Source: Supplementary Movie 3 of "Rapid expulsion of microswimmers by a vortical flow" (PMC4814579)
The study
The authors spin magnetic nickel microparticles in a hanging drop of swimming Bacillus subtilis (strain 1085) to make a swirling flow, and examine how the flow affects the positions and orientations of the bacteria, by experiment and mathematical model.

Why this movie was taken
It belongs to the experiments at high bacterial density (about 10^10 per cubic cm), where bacteria swim collectively. To make a bigger vortex than a single particle gives, four permanently magnetized nickel particles were added; they stick together magnetically as a chain (the large black object). A rotating magnetic field turns the chain at 5 Hz. Single panel, greyscale, no fluorescent marker; the fine grey texture is the bacterial suspension, and lighter areas mean fewer bacteria. The small dark specks are not identified in the paper. The movie is sped up 8 times; no clock or scale bar is printed. Single particles elsewhere in the study have a radius of about 30 µm. It is not stated whether the first frame is before or after rotation starts.

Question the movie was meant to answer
Does the flow around the rotating chain affect the distribution of dense, collectively swimming bacteria, and if so where and how over time?

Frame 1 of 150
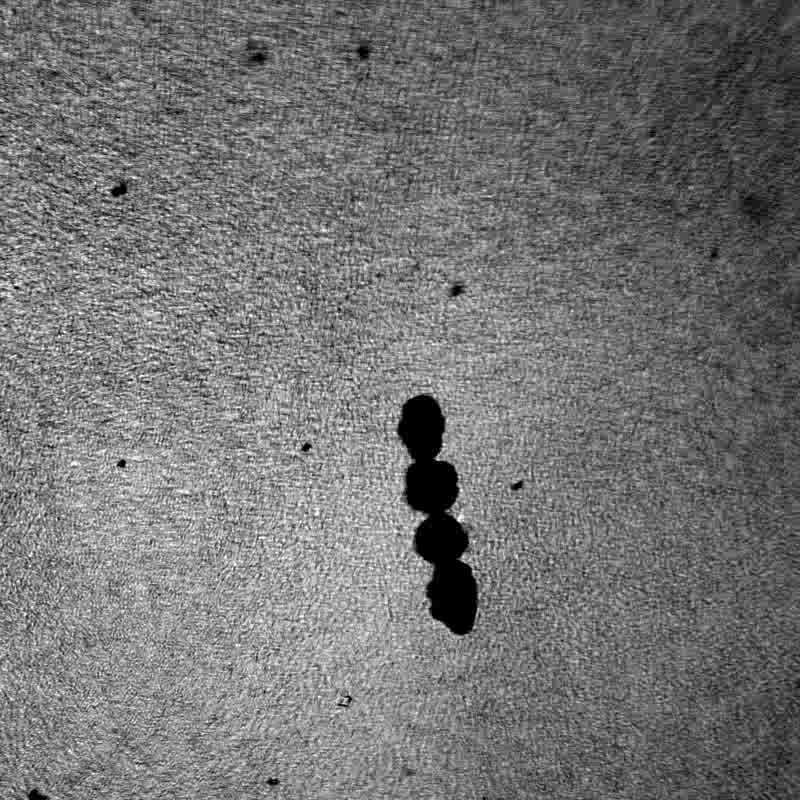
The suspension is a crowd of Bacillus subtilis, rod-shaped cells a few micrometres long that swim by rotating a bundle of flagella behind the body. Each cell pushes fluid backward at its tail and forward at its head, so neighbours stir one another. From other work, at about 10^10 cells per cubic cm these flows, together with rod-to-rod contact, align the cells into short-lived swarming jets and whirls many cell lengths across.

The four-particle nickel chain will impose a vortex on this self-generated motion. Shear in such a flow turns elongated bodies, and because swimmers travel where they point, reorientation could carry them across streamlines and redistribute them, whereas passive particles would mostly circle. The test is whether this bias survives collective swimming, which constantly reshuffles cell directions.

For now the bacteria seem to fill the fluid right up to the chain: the grain is similar beside the nickel and far away, with no lighter halo or dense ring. The broad darkening toward one upper corner is probably uneven lighting, not denser cells. The suspension therefore looks unsorted, consistent with rotation having just begun or not yet started; one still frame cannot show which, or reveal swimming itself.

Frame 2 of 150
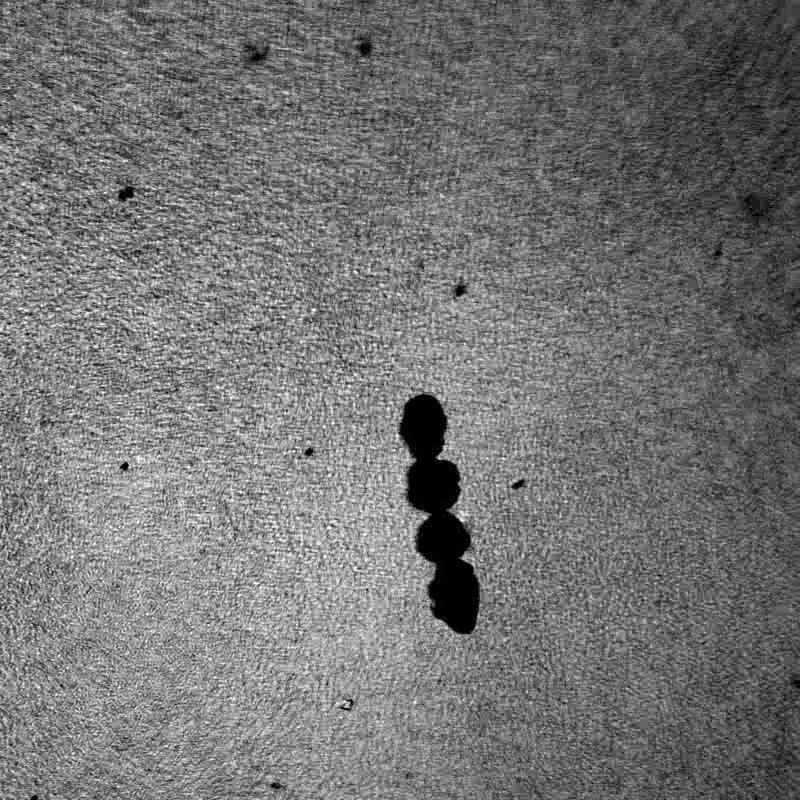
The bacteria are probably stirring the fluid by their own swimming, with no sign yet of an imposed vortex. The small specks, if they are passive, act as tracers: most shift a little between frames, but by different amounts and in different directions. One beside the chain moves along it by several micrometres (taking each nickel particle as about 60 µm wide), while its counterpart on the other side hardly moves. Neighbouring patches of fluid are therefore carried differently, as expected when aligned groups of pushing cells make local jets, though weak drop-scale currents could add to this.

The chain keeps its orientation and only drifts slightly. An image taken after whole turns could hide rotation, but a 5 Hz vortex should sweep nearby specks coherently around the nickel, and they do not move that way. Rotation has probably not started. The grain remains similar up to the nickel surface, so the cells show no redistribution: this looks like the unforced baseline.

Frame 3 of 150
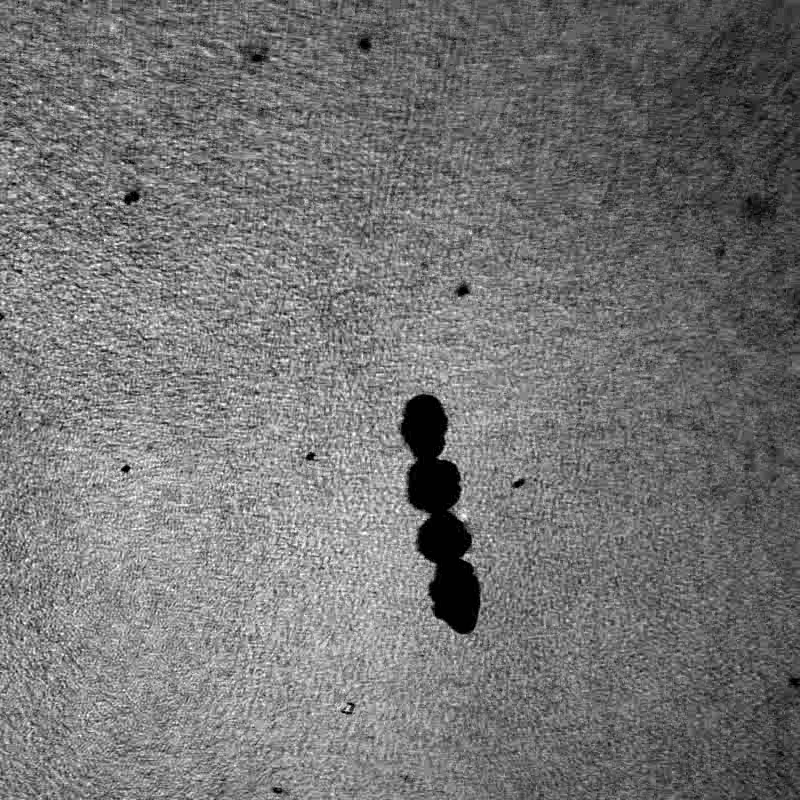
The bacteria still appear to be moving the fluid themselves, with neighbouring regions carried at different speeds. The fastest tracer, in the streaky region up and to the left of the chain, travels roughly 9 µm, while the speck just right of the chain barely moves and one near the top goes the opposite way. In the streaky region the grain is drawn out in a shared slanting direction and its fine pattern is replaced between frames, probably because groups of rods lie roughly parallel and swim on, though compression limits reading single-cell orientation.

Specks left of and below the chain now share a downward, slightly rightward drift, more coherent than I described last time, so a slow drop-scale current probably adds to the swimming flows. It is not a vortex around the nickel: the speck beyond the chain's upper end moves the wrong way to complete that circulation, and the chain holds its angle. No cell-poor zone has formed, so the baseline continues.

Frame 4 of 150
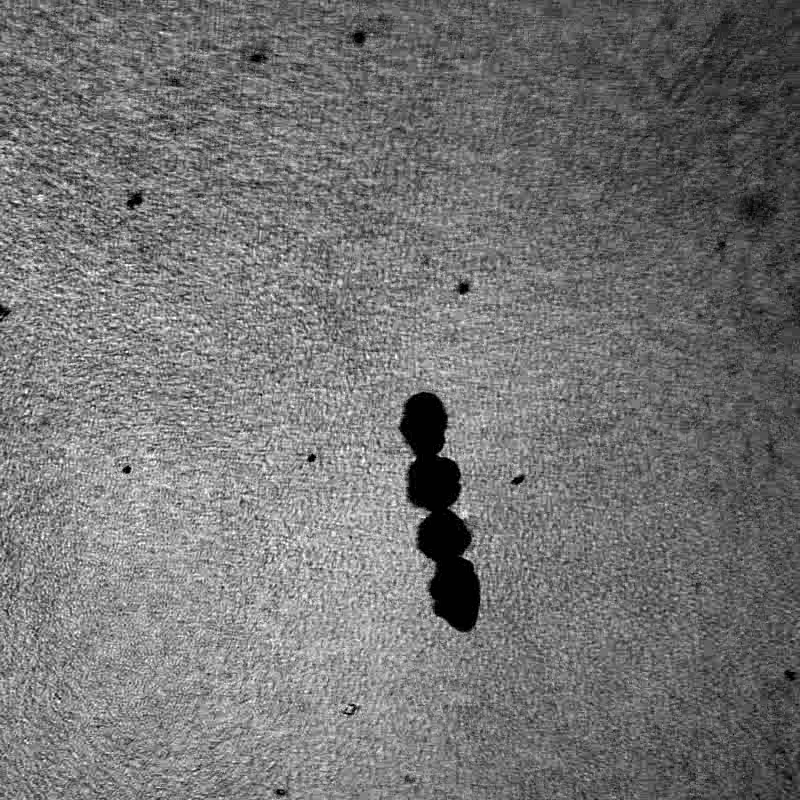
The bacteria are still apparently moving the fluid themselves, and the flow keeps changing. The tracer in the streaky region up and left of the chain slowed from about 9 to 4 µm per frame, while the fastest ones, near the top and far right, now move roughly 7 to 9 µm. Such quick reshuffling fits groups of swimmers that align, jet and break up. The slanted grain persists there with its fine pattern replaced, probably because cells swim through while their shared alignment outlasts individual positions.

Tracers mostly go down on the left, rightward below and up on the right, hinting at a broad counterclockwise circulation. The nickel is unlikely to drive it: a vortex from the chain should be strongest beside it, yet nearby specks move only 2 to 4 µm, and the chain itself drifts upward without turning. A drop-scale current or large collective whirl is more plausible. Cells still show no depletion around the nickel.

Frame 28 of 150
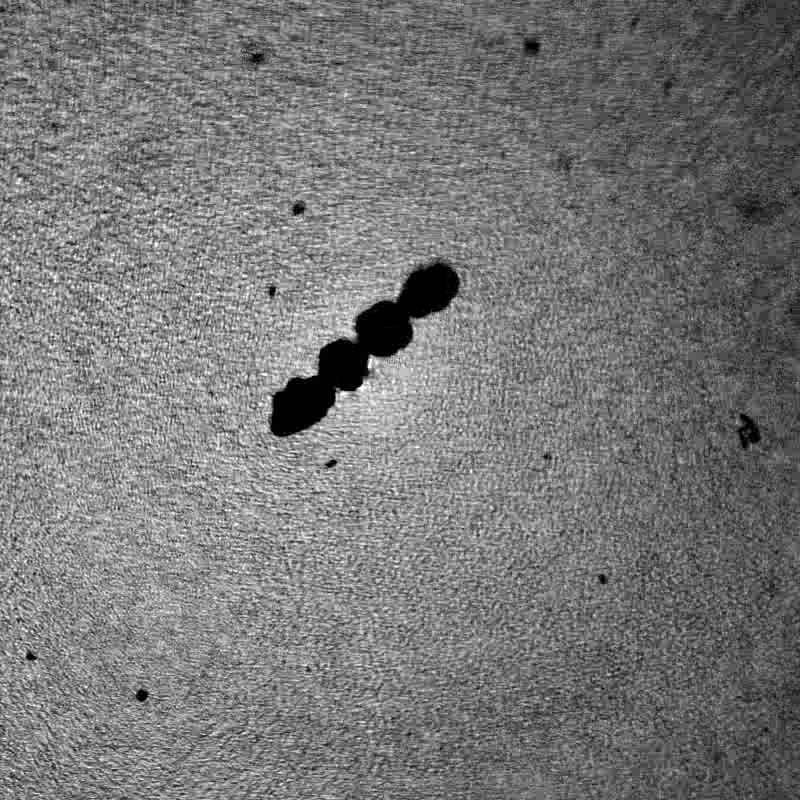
The rotating chain now drives a true vortex, and bacteria near it are thinning out. Rotation began around frame 5; the chain then moved about 170 µm, mostly upward, before settling, and the vortex formed around its new position. Tracers left of, below, right of and above the nickel all circle it counterclockwise. Those several hundred micrometres out travel about 40 to 70 µm per frame, far beyond the earlier collective flows.

The cells' grain curved around the chain within a few frames of the start, replacing much of the slanted pattern, as if shear quickly turned the rods along circular streamlines. The fluid beside the nickel lightened only later, from about frame 14, or some ten turns after the start, and is now about 17% brighter while the suspension 200 to 260 µm out is almost unchanged. This faint, patchy zone persists at different chain angles. Its delay after the grain turned favours depletion over altered scattering from aligned rods: cells may swim outward along their shear-set directions faster than collective mixing refills the centre. No dense outer ring is evident, so where displaced cells go remains open.

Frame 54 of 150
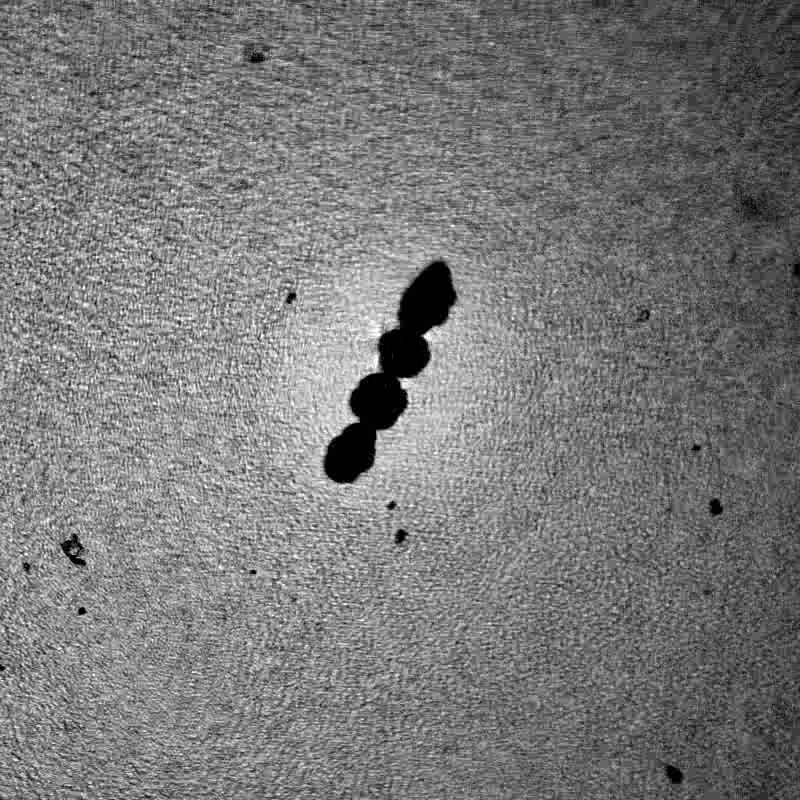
The vortex is now emptying its core of bacteria: the faint, patchy clearing has become a broad, roughly round zone. It reaches about as far as the chain ends sweep, with a gradual edge and weaker grain inside. It stays put as the chain turns, so it is a property of the suspension.

Continued growth favours real depletion, since alignment alone should settle within a few turns. Probably, shear holds rods near the local streamline direction; because each swims straight along a curved path, it slips to a larger circle. Outside the core, collective mixing probably carries some cells back inward, which would blur the edge. Circulating flow alone should not thin an evenly mixed suspension, though cell-poor fluid drawn from another depth could contribute.

Distant tracers still circle counterclockwise at up to about 70 µm per frame, so the drive seems steady. No dense ring is visible; displaced cells may be spread over a much larger area.

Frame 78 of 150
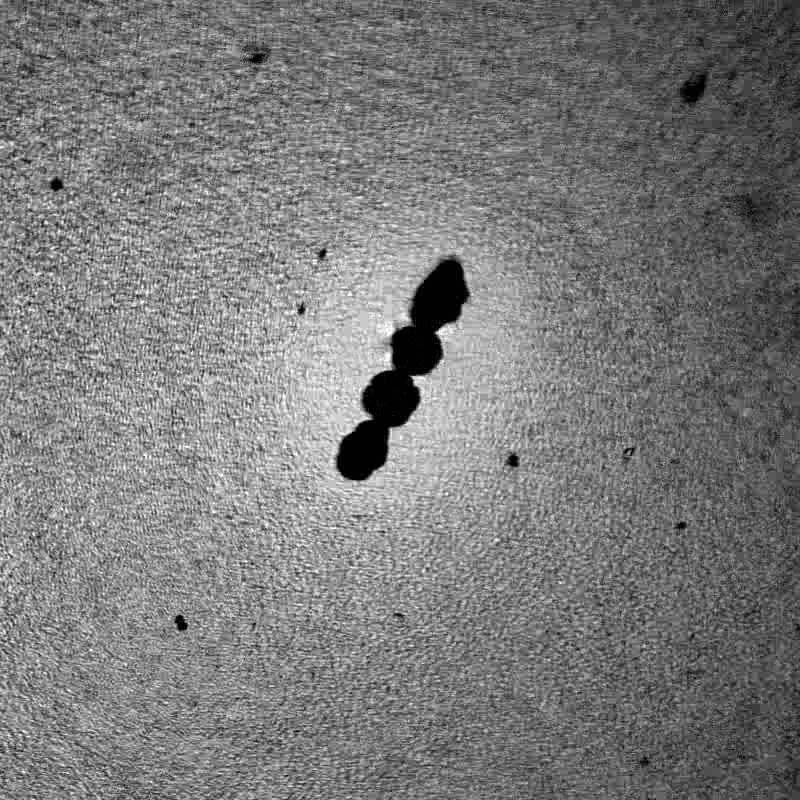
The vortex has gone on removing bacteria from its core. Bacterial grain inside the clearing has weakened to roughly 60% of its contrast at the start of rotation, so many cells have left but some remain, and the cell-poor zone now reaches slightly past the circle swept by the chain ends, roughly 150 µm from its centre. The rim has moved outward about half as fast as in the previous interval, near 1.2 µm per frame. That slowing could mean that swimmers leaving are being offset by collective mixing that carries others back in, but weaker shear farther out, and the larger area left to empty, would also slow it.

Tracers help explain why the zone stays local. They move roughly 130 to 145 µm per frame at about 270 µm from the centre, but only about 80 µm at 360 to 380 µm. Shear therefore weakens outward, and beyond the rim collective reorientation probably overcomes its hold on the rods. Small specks still circle at the rim without obvious outward flinging, which weakly favours swimming over passive expulsion. The rim grades into normal grain, with no dense ring.

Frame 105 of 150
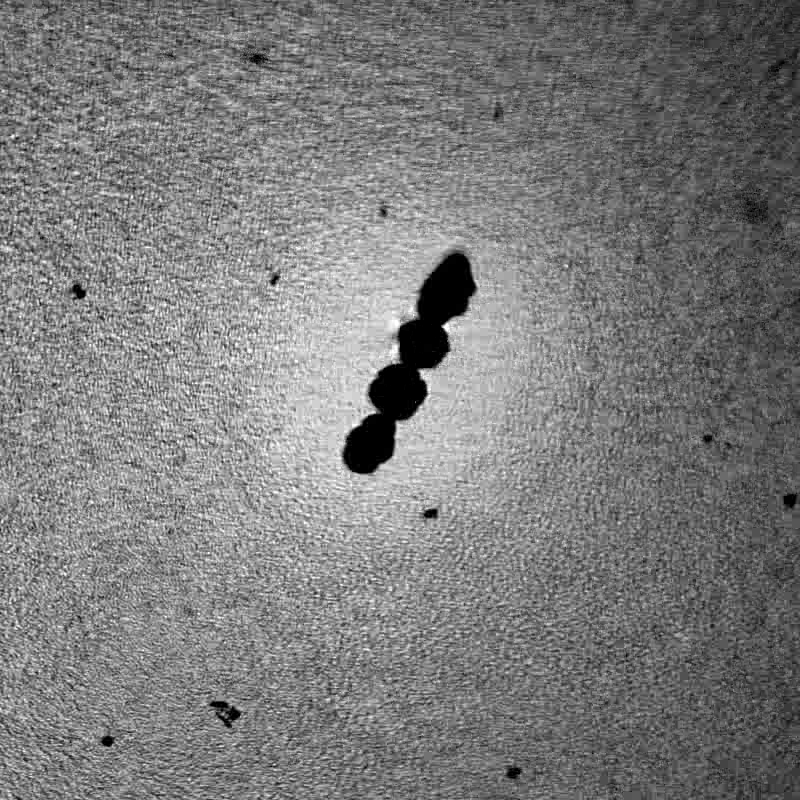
The vortex is still clearing bacteria from its core and is still widening the gap. The core's brightness has nearly levelled off, but grain inside it keeps fading, and the soft edge has moved from about 150 to about 175 µm, well past the circle swept by the chain ends. The advance has slowed to about 0.8 µm per frame, so the system is approaching a balance but has not reached it: swimmers still slip outward, while weaker shear at the larger radius and collective mixing across the rim probably both hold the front back.

A speck at the rim now gives a better control: it circles roughly a quarter turn per frame and stays about 155 to 180 µm from the centre, with no steady outward drift. If passive, it shows that the flow carries material round without rapidly expelling it, favouring swimming as the cause. At about 445 µm, a clump moves only 45 to 70 µm per frame, so cells there feel much weaker shear. Their grain remains dense, with no accumulation ring.

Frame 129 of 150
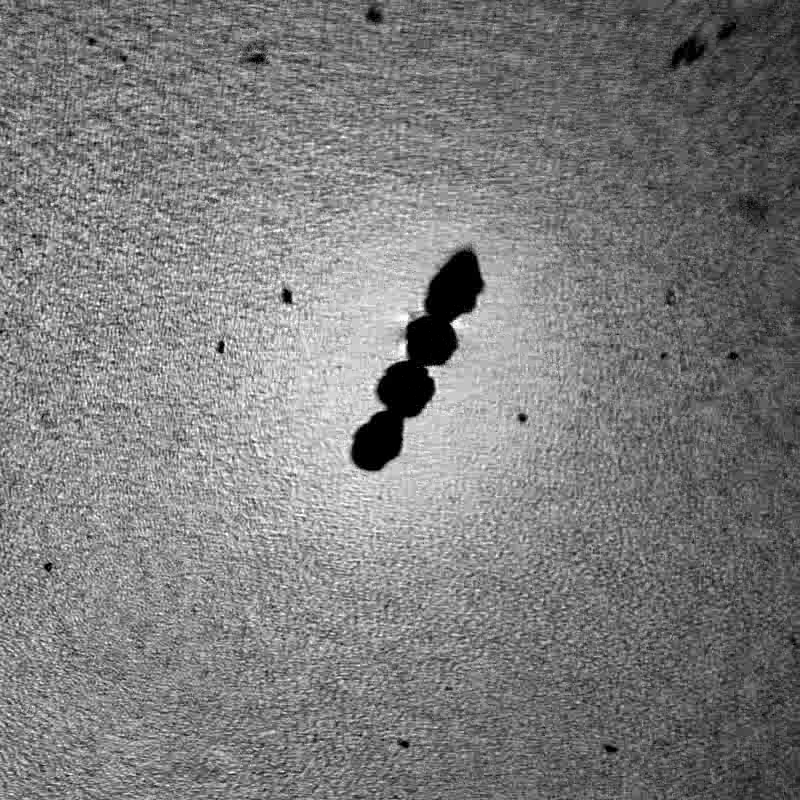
The bacteria are nearer a balance, but the vortex is still slowly enlarging its cleared core. Since frame 105 the core's brightness has hardly changed, yet its soft edge has crept from about 175 to about 185 µm, the band at 150 to 190 µm has kept lightening, and grain has gone on fading there and inside. The front now advances only about 0.4 µm per frame, half its previous pace. Holding such a gap open probably needs continual upkeep: swimmers carried across the rim by collective motion are turned by shear and swim out again.

That shear can be read from two specks. One inside the clearing, at roughly 130 to 160 µm, circles about 105° per frame, while one near the rim, at 160 to 190 µm, covers only about 80°. Neither spirals steadily outward, so if passive they again favour swimming over flinging. Cells outside keep a dense grain, drawn out along the streamlines above the chain, with no accumulation ring, so those displaced have probably spread widely.

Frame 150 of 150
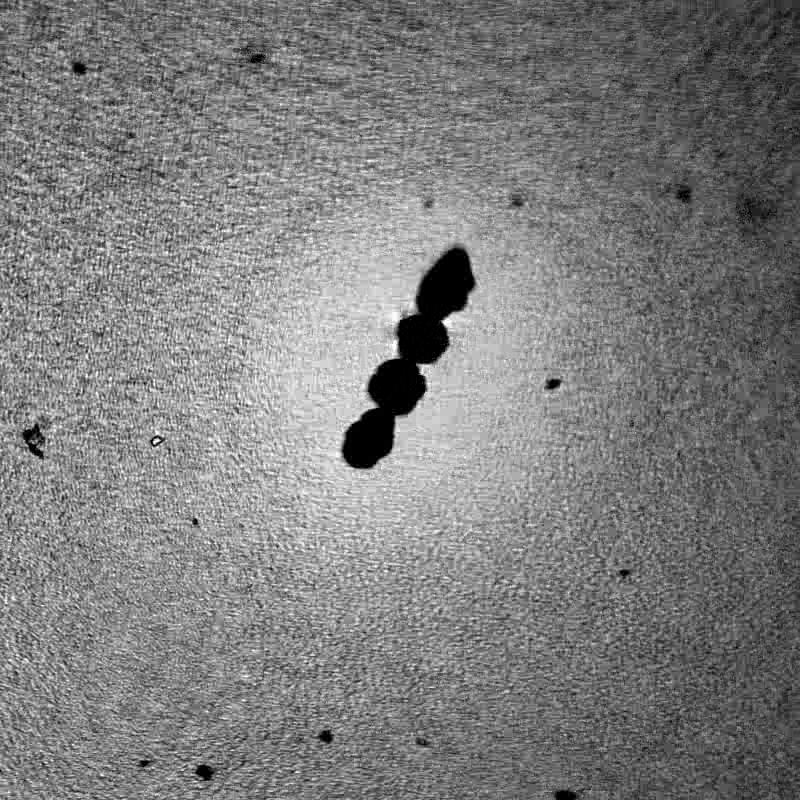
The vortex keeps its core poor in bacteria through the end of the movie, and by brightness the clearing has stopped growing: its soft edge holds at about 190 µm. The grain tells a less settled story, still weakening in the core, to somewhat under half its contrast at the start of rotation, and retreating outward by about 10 µm since frame 129. The system is therefore close to a balance between shear-guided swimming outward and collective mixing inward, but a final steady state is not shown.

Three specks show shear extending across the rim: over three frames they circle at about 105°, 75° and 57° per frame, slower the farther out they travel. The outer two end no farther from the centre than they began; the innermost shifts outward by perhaps 30 µm, comparable with the wobble of these orbits. Flinging therefore remains a weak explanation.

Overall, the flow does redistribute even collectively swimming cells, but only near the chain: clearing grew quickly, then slowed. Farther out the grain stays dense without an accumulation ring, so collective reorientation probably wins there.

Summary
*Bacillus subtilis* cells swim as pushers, and crowded cells stir the fluid in shifting collective flows. Before rotation (frames 1-4), tracers moved up to about 9 µm per frame, a slow broad current was probably also present, and bacterial grain filled the fluid up to the nickel. The chain began turning around frame 5 and moved about 170 µm before settling, so the opening was an unforced baseline. The grain curved with the flow within a few frames, but lightening beside the chain began only around frame 14 and was clear, if patchy, by frame 28. By frame 54 the clearing was broad and round, reaching nearly as far as the chain ends. Its half-bright edge then slowed: about 125 µm at frame 54, 150 at 78, 175 at 105, 185 at 129 and 190 at 150. Grain inside was still fading at the end. Probably, shear holds rods near streamlines, straight swimming carries them outward, and collective mixing returns some, bringing the two close to balance. Beyond the rim, weaker shear leaves the suspension dense.

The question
Yes: the rotating chain redistributes densely packed, collectively swimming bacteria, but only locally. The movie shows where and when clearly and the mechanism only partly. No halo exists in frames 1-4; it appears from about frame 14, is broad at 54, keeps widening through 129 and by brightness is nearly steady to 150. The clearing surrounds the chain's new position, displaced from where it began, which links it to the vortex. Its delay after the grain curved argues against aligned-cell scattering as the main cause. Specks orbiting without steady outward drift weakly favour swimming over flinging. In the study's companion movie with killed cells, far more dilute and around one particle at 10 Hz, no clearing develops, and in a related later experiment dead cells stayed evenly spread while live ones were redistributed (PMC5883006). Those controls support swimming as the cause, but neither matches this density and chain, and without calibrated density or a view in depth the movie cannot exclude some contribution from fluid drawn from another depth.

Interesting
1. Clearing is much slower than swimming. In the real-time version the chain's orientation repeats every six frames, which at 5 Hz means 30 frames per second, so each frame here is about 0.27 s. The edge advanced at about 8 µm/s over frames 28-54, 4-5 µm/s to 78, 3 µm/s to 105 and 1-2 µm/s to 129, whereas cells this dense typically swim at 50-60 µm/s (PMC6203773). Shear may therefore turn only a small part of swimming into net outward drift, with mixing undoing much of it. Confidence is moderate, because the length scale rests on particle size. Test with slow-swimming mutants and immobilized cells at this density.

2. By brightness the rim slows to a near halt at about 190 µm, some 45 µm beyond the chain's half-length, though the grain edge still creeps outward. It may mark where collective reorientation outpaces shear alignment: tracers circle about 105° per frame near 145 µm but only about 12° near 370 µm. Chain geometry could also set it. Confidence is low to moderate. Record for longer, vary rotation rate and chain length separately, and measure local shear and cell orientation; then stop the field and time refilling.

3. Displaced cells form no visible ring. They may spread over a larger area or move to another depth. Some could also hide under the nickel: in later experiments with a single particle at much faster rotation, swimmers collected in a thin layer beneath it (PMC5883006). I am fairly sure no strong ring appears, but unsure where the cells go. Image fluorescent cells in three dimensions and count them across the drop.

